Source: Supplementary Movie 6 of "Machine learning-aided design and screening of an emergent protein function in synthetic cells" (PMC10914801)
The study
The authors use a machine-learning model to generate artificial variants of the bacterial protein MinE (called synMinE), score them by computer, test them in lipid droplets, and then test some in living Escherichia coli. MinE works with MinD, a protein that binds the inner membrane, in the system that positions the cell division site.

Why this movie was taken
It is part of the test in living cells. E. coli lacking their own minD and minE genes (strain HL1) carry a plasmid, induced with IPTG, that encodes one variant, synMinEv37, together with MinD tagged with mGreenLantern. Green shows MinD; synMinE itself is not labelled. Cells lie on an agarose pad at room temperature and are imaged by confocal microscopy. Single panel, one frame every 5 s, from 00:00 to 03:10 (clock in mm:ss). Scale bar 20 µm.

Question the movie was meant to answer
With synMinEv37 in place of natural MinE, what do the cells look like, how is MinD distributed in them, and does that distribution change over time?

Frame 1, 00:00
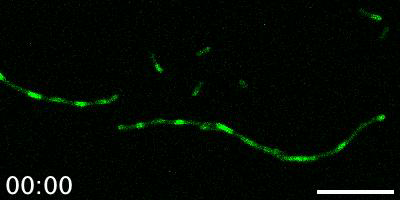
In normal E. coli, ATP-bound MinD dimerises and binds the inner membrane, where it recruits the division inhibitor MinC and also MinE. MinE triggers ATP hydrolysis and releases MinD, which exchanges its nucleotide in the cytoplasm and rebinds elsewhere. This cycle carries MinD from pole to pole, typically within about a minute, so inhibition averages lowest at midcell and FtsZ assembles there. Here synMinEv37 must do MinE's job, and the mGreenLantern tag reports only MinD; the variant, MinC and the division ring are unseen.

The cells already differ greatly in length. One filament runs for roughly 75 µm without a gap in MinD signal, although it looks thicker in two places, where cell ends may lie side by side, so it could be a chain of long cells rather than one. A second filament runs out of view, while nearby cells are only about 2–6 µm long. Division has therefore probably been blocked or misplaced in some cells, perhaps because of uneven expression from the plasmid.

MinD is not uniform. It is concentrated in several unevenly spaced zones along each filament, separated by dimmer stretches, and in some short cells it is enriched toward one end. Such zones would suit a multi-node MinD wave, since wild-type Min forms several in filaments, but static patches would look the same in one frame. Whether the zones exchange MinD over the coming seconds will show if the variant drives the cycle.

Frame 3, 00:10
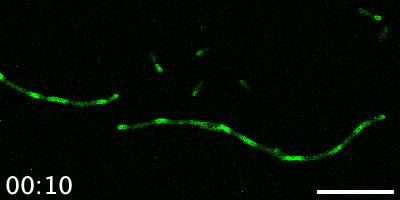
MinD is leaving some membrane zones and accumulating in neighbouring ones, so the patches are not static, which favours synMinEv37 driving MinD's release. Near one pole of the long filament, two zones about 10 µm apart fade almost completely within 10 s, while MinD builds up at the pole and midway between them. At 00:05 the old zones are fading roughly in place as the new ones fill, which suits detachment, diffusion through the shared cytoplasm and rebinding better than patches sliding along the membrane. Bleaching could not create the new zones.

The second filament does likewise: one zone empties as its neighbour and the pole gain MinD. This resembles the antiphase standing waves of wild-type Min in filaments. Elsewhere the change is smaller: some mid-filament zones persist, and another shortens, so different stretches are probably at different phases. One short cell draws its MinD toward one end, but no zone has yet refilled, so a repeating cycle is still unproven.

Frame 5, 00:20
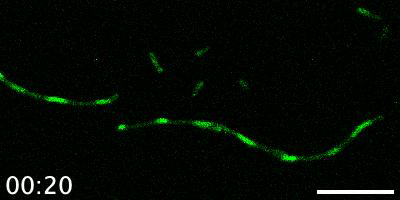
MinD is now crossing short cells from end to end, as the variant must make it do to replace MinE. In the roughly 6 µm cell farthest from the filaments, MinD sits mainly at one pole at 00:10, shows at both at 00:15, and favours the opposite pole by 00:20. One pole losing MinD while the other gains it fits release and rebinding. Two other short cells also shift MinD toward their opposite ends, one only as far as an almost even spread. A return trip is still needed to show oscillation.

In the second filament, one zone disperses while MinD accumulates several micrometres farther from the visible pole; that pole also empties. The long filament loses MinD from one pole and a mid-filament zone as adjacent zones strengthen. Near its other pole, the recently filled zones persist but narrow as MinD between them thins. Probably synMinEv37 is trimming their edges, as wild-type MinE does, but it is unlabelled.

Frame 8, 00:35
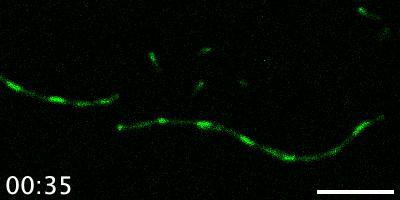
MinD is mostly in the trimming phase, in which zones shrink in place before new ones take over. In the long filament, several zones stay put but shorten. The broad mid-filament zone contracts into a compact patch, while one pole and a zone near the other pole dim. This fits synMinEv37 releasing MinD from zone edges faster than it rebinds, as wild-type MinE does.

The second filament shows the handover: from about 00:30, MinD collects in the empty stretch between two zones, and by 00:35 the zone nearer the visible pole is weakening. Farther along, a diffuse patch condenses while the middle zone narrows. Faint MinD in gaps of the long filament may be the start of similar refilling.

One short cell moves its MinD to the end away from the filaments by 00:30, and another goes from an even spread to one-ended. The farthest cell keeps its MinD at the same pole, now more compactly, so no return trip is established there.

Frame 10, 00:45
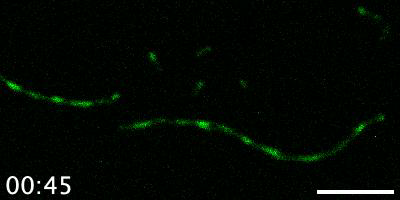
MinD is now returning to sites it left earlier, which strengthens the case that synMinEv37 sustains a cycle rather than a single redistribution. All cells are dimmer at this moment, so only changes in distribution count. Near the pole of the long filament where two zones emptied at about 00:05, the zones that replaced them now disperse: the pole and its neighbour fade from 00:40 as MinD refills the two stretches on either side of that neighbour. Reversal after about 35 s suggests a period of roughly 70 s here. The opposite pole, which lost MinD by 00:20, is also regaining it.

Mid-filament, one trimmed patch disappears while MinD collects on both sides of it, consistent with release and rebinding nearby; other compact patches persist, so handover is not synchronous. In the second filament a gap refills as the zone between it and the visible end disperses. The kinked segment at that end regains MinD at its tip, which last filled near 00:10, so it is cycling faster than the filament and may be a separate short cell.

One short cell goes from one-ended to nearly even, probably mid-transfer. The farthest cell keeps MinD mainly at the same pole, with only a hint at the other.

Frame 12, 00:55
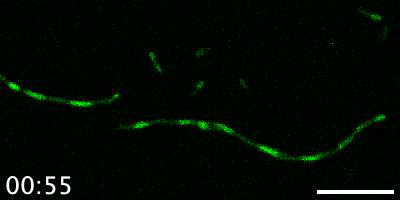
MinD in the farthest short cell now makes its return trip, so synMinEv37 supports pole-to-pole oscillation there. Its MinD leaves the pole it has held since about 00:20, is nearly even at 00:50, and collects at the original pole by 00:55. The two crossings, near 00:15 and 00:50, suggest a full cycle of a little over a minute, similar to the long filament. Other cells keep different time: one about 4 µm long has already reversed near 00:25 and again near 00:45, a cycle of under 50 s, while a similar-sized neighbour has held the same end since about 00:20. Length therefore does not set the pace alone; the MinD:synMinE ratio in each cell may matter. The transfer in the farthest cell is quick after a long dwell, as expected if release accelerates once the variant catches up with bound MinD. The short cell nearest the second filament is probably mid-transfer, with MinD now at both ends.

In the long filament, the zone beside one pole empties within 10 s as MinD fills that pole and the stretch on its other side. Mid-filament, a compact zone weakens while its two neighbours strengthen. In the second filament, one zone disperses and the adjacent gap fills.

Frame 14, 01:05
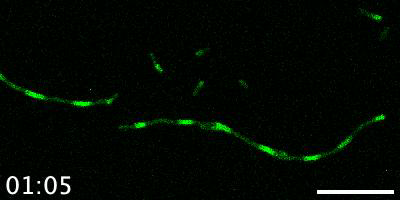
MinD is finishing its handovers and entering the next trimming phase, so the cycle continues beyond the first reversal. In the long filament, the mid-filament zone that was weakening at 00:55 is almost gone by 01:05, and MinD has condensed into the zones on either side of it. Most other zones stay in place but become shorter, with sharper edges, as expected if synMinEv37 again releases MinD from zone edges faster than it rebinds. The diffuse patch near one pole condenses too.

In the second filament, the outermost zone near the field edge disperses within 10 s, while its neighbour strengthens. In the kinked segment at the visible end, MinD leaves the tip for the segment's inner end, where it also sat near 00:25–00:30. Two such visits about 40 s apart fit a short cell oscillating on its own, faster than the filament.

The short cell nearest this filament completes its transfer, going from both ends to mainly the end nearer the long filament. Another spreads from one-ended toward even after a long dwell, probably starting its transfer. The farthest cell keeps MinD at the pole it regained at 00:55, consistent with a dwell between crossings.

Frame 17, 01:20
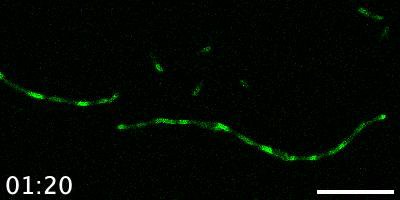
MinD is starting another handover, and near one pole of the long filament this completes a full cycle. That pole filled at about 00:10 and emptied around 00:45. It now regains MinD from 01:10, while the zone beside it shrinks and is nearly gone by 01:20. The next gap fills as the zone beyond it weakens, restoring the 00:10 arrangement after about 70 s. Return to the same sites suggests that synMinEv37 sustains a standing wave.

Farther along, MinD fills the gaps on both sides of a mid-filament zone before that zone has dispersed, so rebinding overlaps with release. The second filament likewise refills the gap between its two main zones, and the kinked end segment refills its tip, again about 40 s after the last time.

The farthest short cell crosses again at about 01:15, in the same direction as at 00:15, so its full cycle takes about 60 s. Two other short cells also reverse, one after only about 25 s at its previous end and the other after about 50 s, whereas the one nearest the second filament keeps a compact one-ended zone, so cells differ in both phase and pace.

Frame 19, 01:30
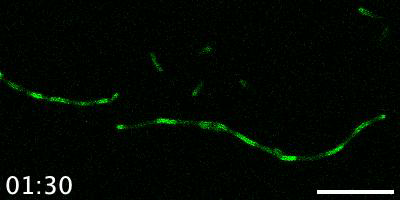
MinD is completing the handover that had begun by 01:20, and release now catches up with rebinding. In the long filament, the mid-filament zone whose flanks were already filling weakens by 01:25 and is nearly gone by 01:30, while MinD condenses on both sides of it. The next old zone along disperses even sooner, within 5 s, so the membrane between these two now holds a single compact patch. Old zones thus empty in place, one slightly after another, which again argues against sliding patches. Farther along, MinD builds up in the stretch just inside the pole as the pole dims.

The second filament does the same: one zone empties as both neighbours strengthen, and MinD fills another gap near the field edge.

The farthest short cell finishes its crossing, clearing the end it is leaving. The cell nearest the second filament, compactly one-ended at 01:20, spreads its MinD almost evenly by 01:30, so it too is probably mid-transfer, later than its neighbours.

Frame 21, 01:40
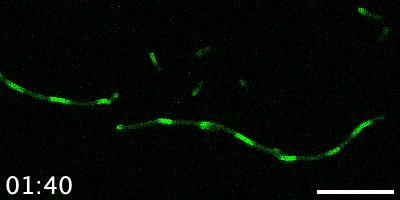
MinD in the second filament completes its handover and settles into three well-separated zones. The old zone between the two outer ones shrinks by 01:35 and is almost gone by 01:40, while MinD on both sides of it condenses. The dim patch nearer the visible end empties too. The remaining zones lie about 12 µm apart, wider than the roughly 8 µm wavelength reported for wild-type Min in filaments [PMC2749335], so synMinEv37 may let MinD spread farther before releasing it, although expression levels could also matter.

The long filament mostly enters trimming. In its thickened mid-filament stretch, one part of a double zone empties within 5 s while MinD condenses in the other; two cell ends lying side by side there could give this pattern, as could a handover within one cell. The neighbouring zone shortens, while one pole empties as MinD strengthens just inside it.

The short cell nearest the second filament finishes crossing to the end away from the long filament. Its mid-transfers near 00:55 and 01:30 imply a period of about 70 s. Another short cell spreads from one end, starting its own transfer, while the farthest cell holds its MinD in place.

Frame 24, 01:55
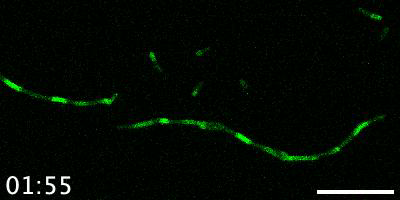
MinD is starting its next handover, and near one pole of the long filament it repeats the 00:45 reversal. That pole empties by 01:50 while MinD fills the stretch just inside it, then the gap beyond the neighbouring zone, which shortens. The pole last emptied around 00:45, so the period of roughly 65–70 s holds for a second cycle. The refilling begins as diffuse MinD while older zones are still bound, so synMinEv37 probably shrinks those zones while MinD released from them rebinds in MinD-poor gaps. Farther along, MinD also spreads into the stretches beside a compact zone.

In the second filament, a new patch forms by 01:55 between the middle zone and the one near the visible tip, while the middle zone shortens.

The farthest short cell crosses again between 01:45 and 01:50, in the same direction as at 00:50, supporting its period of nearly 60 s. Another short cell goes from spread to one-ended, whereas the one nearest the second filament mostly holds its MinD in place.

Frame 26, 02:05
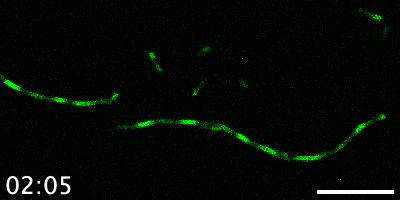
MinD is completing the handover begun by 01:55, with old zones losing it in place as their neighbours condense. Near the pole of the long filament that emptied by 01:50, the compact zone weakens by 02:00 and is almost gone by 02:05, while MinD concentrates on both sides of it. At the opposite pole, MinD reaccumulates at the tip as the zone just inside shortens and a weak patch farther in disperses. Elsewhere a broad region resolves into two separate zones, probably as release and rebinding sharpen their edges.

The middle zone of the second filament weakens as MinD gathers in the gaps on either side. In the kinked segment at its visible end, MinD moves back to the tip for the fourth time, roughly every 40 s, about twice as fast as the filament beside it. That independence supports a separate short cell lying against the filament's end.

The short cell nearest this filament again has MinD at both ends. Its mid-transfers near 00:55, 01:30 and 02:05 are evenly spaced, so its roughly 70 s period is regular. Another short cell completes a crossing within 10 s, while the farthest cell keeps its MinD one-ended.

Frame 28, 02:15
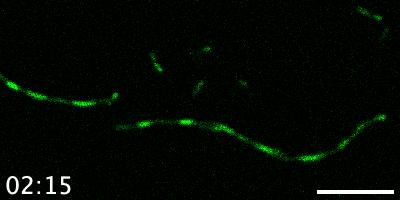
MinD is completing this handover unevenly along each filament, with some zones dispersing while others are only trimmed. In the long filament, the zone just inside one pole fades over these 10 s as MinD gathers at the tip and in the stretch on the zone's other side. A compact mid-filament zone also weakens by 02:10 and is nearly gone by 02:15 while its neighbour toward the other pole strengthens. Toward that other pole, two zones stay in place but shorten, so release probably outpaces rebinding at their edges.

In the second filament, the middle zone loses its MinD in place and the patches on either side condense, leaving a wide MinD-poor stretch.

The farthest short cell is again nearly even, probably crossing. Its crossings in this direction near 00:15 and 01:15 predicted this one, supporting a regular 60 s period. The cell nearest the second filament now favours the end nearer the long filament, as at 01:05, also matching its 70 s cycle. Nearby, another short cell shifts MinD to its opposite end after about 60 s at one end, having earlier spent about 50 s at the other, so its cycle takes nearly two minutes and is the slowest of the short cells.

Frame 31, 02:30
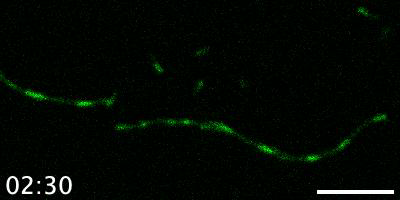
MinD is beginning another handover, and near one pole of the long filament it is restoring the 00:10 and 01:20 arrangement, so this stretch is entering a third cycle on a period of about 70 s. The pole refills from 02:20, and the two zones about 11 µm apart weaken as MinD gathers in the gap between them; all cells look dimmer around 02:25–02:30, but the refilling shows real transfer. Both zones shorten before that gap fills clearly, suggesting that synMinEv37 releases MinD for rebinding where the membrane is depleted. Farther along, another zone extends into its neighbouring gap, while two others only shorten.

In the second filament, the outermost zone disperses in place and the main zone near the visible end is trimmed. The kinked segment there shifts MinD from its tip to its inner end, as at 01:05 and 01:45, keeping its own cycle of about 40 s.

The farthest short cell completes the crossing predicted for 02:15 and clears the end it left. The cell nearest the second filament also becomes compactly one-ended, while another spreads its MinD, probably mid-transfer.

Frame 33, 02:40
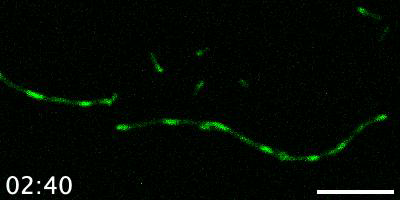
MinD is completing the handover that began by 02:30, restoring the pattern seen at 00:10 and 01:20 near one pole of the long filament. The two weakening zones about 11 µm apart empty in place, the smaller one, nearer the pole, first (mostly gone by 02:35). MinD meanwhile condenses at the pole and in the gap between them. This third occurrence, at intervals of roughly 75 s, argues for a stable wave sustained by synMinEv37.

Mid-filament, the broad zone persists in the thickened stretch, now hook-shaped as if it covered parts of two strands lying side by side. Farther along, MinD fills a gap between two compact zones while both remain bound, so rebinding again starts before release is complete. The second filament mainly trims its zones, with faint MinD entering the gap between the main two.

The short cell nearest this filament extends MinD toward its emptier end, on schedule for a mid-transfer near 02:40, though its old end still dominates. The farthest cell stays one-ended but shows faint MinD opposite, probably preceding its next crossing. Another short cell goes from spread to one-ended.

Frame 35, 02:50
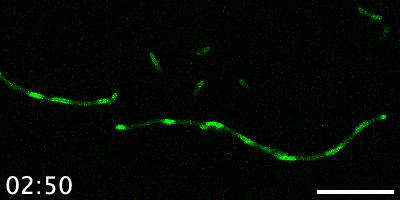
MinD is completing the handover begun by 02:40 in the far half of the long filament, where rebinding led and release now catches up. The two compact zones flanking the filling gap lose their MinD in place, the one nearer the pole almost completely, while MinD condenses between them and on the far side of the other zone. The new patches lie about 11–12 µm apart. The far pole is trimmed as MinD gathers just inside it, as around 01:30–01:40. Toward the other pole, zones stay put and shorten, so they are probably in the trimming phase.

In the second filament, the main zone nearer the visible tip disperses as MinD fills the gap beside it and the stretch just inside the tip.

The farthest short cell crosses on its 60 s schedule, nearly even at 02:45 and favouring the opposite end by 02:50. The cell nearest the second filament completes its transfer away from the long filament, as at 01:40, on its 70 s cycle. Another spreads its MinD almost evenly, while its neighbour stays one-ended.

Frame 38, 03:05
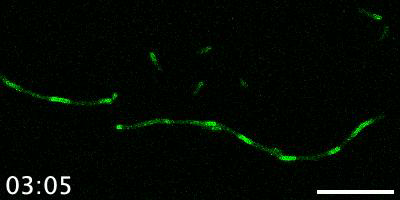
MinD is completing a handover in the second filament while the long filament trims old zones and starts its next exchange. In the second filament, a new patch builds toward the field edge from 02:55 while the neighbouring zone shrinks in place, and that zone is almost gone by 03:05. The middle zone stays between them and shortens only slightly, which again fits release and rebinding better than a sliding patch.

Near the pole of the long filament with the well-timed cycle, the polar zone shortens and its neighbour about 12 µm away fades as diffuse MinD enters the gaps beside that neighbour. This is the reversal seen around 00:45 and 01:55, on schedule for a period of 70–75 s. The opposite pole empties by 03:00 as MinD condenses just inside it, about 80 s after it last did so. About 15 µm in from that pole, MinD now fills a short zone that ends abruptly at the place where an equally short zone, filled at other times, begins. Such half-length zones in opposite phase would be expected at two abutting poles, so the last 15 µm is probably a cell of its own, with its own timing.

The farthest short cell finishes its crossing, as does another that was nearly even at 02:50. The one nearest the second filament trims MinD into a compact end zone.

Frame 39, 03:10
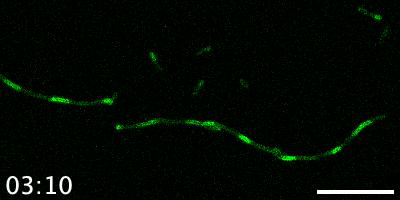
MinD is still cycling as the movie ends, with the long filament continuing the reversal begun by 03:05. Near its well-timed pole, the old zone about 12 µm away is almost gone while MinD strengthens on both sides of it, and the polar zone weakens only slightly. Compact zones farther along hold in place, so phases differ along its length, as they would if it is a chain of separate cells.

At the visible end of the second filament, MinD in the kinked segment leaves the tip and condenses at its inner end within 5 s, on its roughly 40 s cycle, while the newer zone toward the field edge strengthens.

The farthest short cell gains MinD at its emptier end before the old end clears, as its 60 s schedule predicts for about 03:15. The cell nearest the second filament remains one-ended.

Over about two and a half cycles in the filaments and more in the faster cells, synMinEv37 thus appears to supply MinE's ability to drive MinD oscillation, although no variant-free cells are shown here. Whether it restores correct division is unresolved: filaments persist, and no division is seen in this short window.

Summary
In wild-type cells, MinD-ATP binds the membrane and MinE triggers its release. Repeated release and rebinding keep MinD, and the division inhibitor MinC that it recruits, lowest on average at midcell. Here synMinEv37 must replace MinE, and only MinD is visible.

At 00:00, MinD occupied uneven zones along two filaments, one about 75 µm long and probably a chain of cells, and was one-ended in some cells of about 2–6 µm. By 00:10, zones emptied in place as neighbouring gaps filled, and the reverse exchange followed around 00:45. Between handovers, zones stayed put and shortened, probably because the variant released MinD from their edges. Near one pole of the long filament, the 00:10 pattern returned around 01:20 and 02:40, a period of about 75 s. The farthest short cell crossed near 00:15, 01:15 and 02:15, with return trips between, a period of about 60 s. At 01:40 the second filament held three zones about 12 µm apart. MinD was still cycling at 03:10.

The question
The movie answers clearly for MinD and partly for the cells. MinD is concentrated in membrane zones that change repeatedly. It oscillates from end to end in four short cells (farthest cell: 00:00, 00:45, 02:30 and 03:10) and as standing, multi-zone waves in filaments; the two smallest, dim cells show no clear transfer. Comparing 01:40, 02:30 and 03:10 shows the long filament's far pole empty, filled and empty again. The cells are a mixture of filaments and short cells. This supports synMinEv37 driving MinD release, but the variant is unlabelled and no variant-free control is shown. Correct division is not shown: no cell divides, and neither FtsZ nor septa are visible.

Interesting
1. Pace varies and is mostly slow. Short cells cycle in about 50, 60, 73 and 120 s, without following length, and filaments in about 75–80 s, whereas cells in the paper's wild-type MinE movie mostly take 34–42 s. Same-phase zones also lie farther apart than the roughly 8 µm reported for wild type [PMC2749335], and MinD often fills gaps before neighbouring zones empty (01:20, 02:40). Weaker release by the variant, or higher MinD:synMinE ratios, would explain this; in models, more MinD or less MinE lengthens the period [PMC1484588]. The slowness is clear, the cause a guess. Labelled synMinE, titrated expression and release assays beside MinE would test it.

2. The long filament may be several cells. It is doubly thick in two places, and near 15 µm from its far pole two short opposite-phase zones abut, like facing poles. The kinked end of the second filament cycles in about 40 s, half the filament's period. Moderate confidence. Membrane dye or bleaching one segment would show whether cytoplasm is shared.

3. Long cells persist despite oscillation, since even the apparent units are about 15–25 µm. Excess MinD could, with MinC, keep inhibition high throughout, or long cells could predate working oscillation. Low confidence. IPTG titration, minC deletion, FtsZ labelling and following growth for hours would separate these; DNA staining would show whether the smallest cells are minicells.

